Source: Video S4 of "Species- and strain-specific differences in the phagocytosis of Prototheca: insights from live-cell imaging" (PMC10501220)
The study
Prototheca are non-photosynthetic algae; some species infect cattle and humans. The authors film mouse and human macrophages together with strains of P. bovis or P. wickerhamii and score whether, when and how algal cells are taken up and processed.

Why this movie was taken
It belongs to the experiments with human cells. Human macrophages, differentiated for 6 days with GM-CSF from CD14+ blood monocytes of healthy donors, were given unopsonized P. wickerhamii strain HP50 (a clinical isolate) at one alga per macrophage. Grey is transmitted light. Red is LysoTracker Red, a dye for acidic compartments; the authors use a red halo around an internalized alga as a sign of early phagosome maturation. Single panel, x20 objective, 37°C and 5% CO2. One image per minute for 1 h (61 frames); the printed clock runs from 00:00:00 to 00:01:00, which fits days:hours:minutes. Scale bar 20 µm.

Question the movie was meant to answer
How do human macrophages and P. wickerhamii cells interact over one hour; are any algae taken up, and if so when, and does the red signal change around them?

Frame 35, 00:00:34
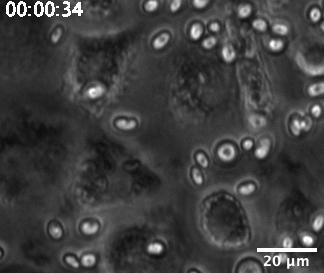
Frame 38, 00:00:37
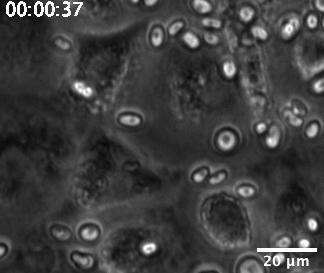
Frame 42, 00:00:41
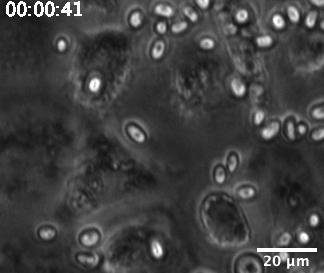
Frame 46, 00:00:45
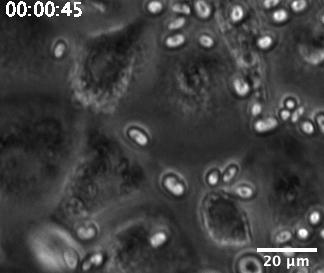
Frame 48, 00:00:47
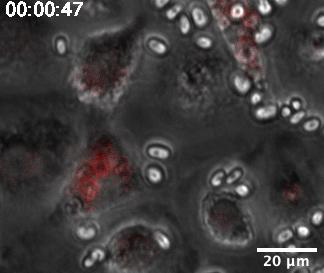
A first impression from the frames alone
A retracting macrophage tows several algae in order, like beads on a line. Seen: as the tip shortens, the small alga, its larger neighbour and a multi-lobed cluster move toward the cell while keeping their order, and free algae move independently. A thin granular tail links the tip to the first alga around frames 43-48. Inference: a retraction fibre or membrane tether with several bound algae, or algae sticking to one another, could gather non-motile prey beyond the cell body. This mode of collection is not mentioned in the background.

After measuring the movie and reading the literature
Shrinking macrophage arm draws in two algae
In one movie, one human macrophage shortened an arm and two algae at its end came in with it; a clump of algae next in the row moved the same way but less and later, so a string holding the whole row is not shown.

First, what is missing. There is one arm in one movie and no second movie of these cells with this species. No membrane or actin label exists, so no tether can be tested. The test for step-by-step coupling between arm and algae also came out weak: under circular shifts the true alignment ranks only 2nd and 3rd of 14.

Human macrophages seldom eat unopsonized P. wickerhamii (about 20% or fewer in an hour). In Video S4 an elongated macrophage shortens its arm while algae seem to trail from it in a row, and the first reader suggested a tether.

Two of the four objects in the row do come in with the arm. A larger alga docks at the tip's bulb around frames 24-26 and a small one is beside it by about frame 38. Over frames 38-52 the tip moves 13.3 um, the small alga 16.6 um and the larger 15.4 um. They stay 5.88 +/- 0.19 um apart for 24 frames. A granular neck joins tip and first alga in frames 43-48. The hold is not rigid: both algae draw 2-3 um closer to the tip. Eleven tracks elsewhere show nothing similar, though some may be cell texture or algae touching cells; one unidentified track on the arm does share the motion. Carriage by the arm is the likeliest reading, but the bond itself is untested.

The cluster behind them keeps its order and stays 7-11 um from the larger alga, as the reader saw. It moves the same way, but only 7.8 um up against 21.6 um, and in frames 46-52 it moves 0.8 um while the larger alga moves 9.8 um. Simulated 1:1 towing never gave so little in 5000 runs; half coupling is unlikely but not impossible. No strand is resolved there. The fourth alga leaves at frames 58-61, and a separate pair comes 13 um toward the row with nothing visible pulling it.

A cell border may explain the outer algae: a faint ridge runs from the arm before the cluster enters. Against this, the ridge is no stronger than several control patches, and the algae sit about 5 um below it. Stickiness between algae or a slack link also remain possible.

The passages, Fig. 2 and supplements opened do not report this. Nearest opened paper: macrophage filopodia holding bacteria, which also cites pulling of targets. What is left is one example with a whole arm and two algae, without visible uptake.

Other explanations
A. One tether or retraction fibre bearing the whole row (first reader). For: order kept, bounded L-C distance, same overall direction. Against: no strand resolved, 1:1 coupling excluded by simulation, the fourth alga leaves. A slack or hinged link remains possible. About 0.15 for the cluster.
B. Algae stick to one another. For: S-L constant spacing; the cluster's lobes stay together; a separate pair keeps 5.0-6.6 um spacing away from the arm. Against for L-C: the angle turns by about 110 degrees and L moves without C; a large round alga beside S and L in frames 31-39 moves away. About 0.2 for L-C; for S-L not separable from both binding one membrane.
C. Drift or convection. Field shift is small, and tracks at x<225 have no mean drift. About 0.1 for S and L, since free space opened by the arm could let algae follow; 0.3 as a contribution to the cluster and the incoming pair.
D. A spreading neighbour pushes algae along. Fits cluster and pair; no edge tracked. About 0.25, overlapping with the border explanation.
E. Tracking or splice artefact. The event is continuous by eye; the red jump at frame 47 (0.00 to 2.78) concerns the red channel only. Below 0.03.

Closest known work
Nearest opened: PMC3791455 (passages). Macrophage filopodia hold surface-bound E. coli for many minutes; it says filopodia in fibroblasts and macrophages were reported to pull targets toward the cell body, citing Kress et al. 2007 (listed as PMC1913848, not opened), but saw no such inward movement of its own bacteria. Same: targets held at a retracting macrophage extension. Differs: thin filopodia and fixed-in-place bacteria. PMC13268994 (passages): P. wickerhamii adheres to Raw 264.7 macrophages (22.6-35.8%); plate and fixed-cell assays, no motion. PMC12153285 (passages): Prototheca uptake across species; no towing in what was returned. Seen as abstracts only: PMC6750930, PMC9023195 and PMC9950420, PMC8301104. Left as new: one example with a whole arm, two algae of this species, and no visible uptake.

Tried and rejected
My first claim of step-by-step coupling to the tip rested on a shuffle test; the circular-shift test does not support it, so the claim is now shared travel and lasting closeness. My first comparison called the other tracks unbound and left out a track on the arm with r=0.44; both are corrected. Zero L-C correlation alone was dropped as evidence after the power check; net displacement carries the argument. Automatic tip tracking failed at frame 35 and cluster tracking at frame 43; hand-picked peaks and a mean-shift centroid replaced them. The ridge is weak against control patches and is kept only as support.

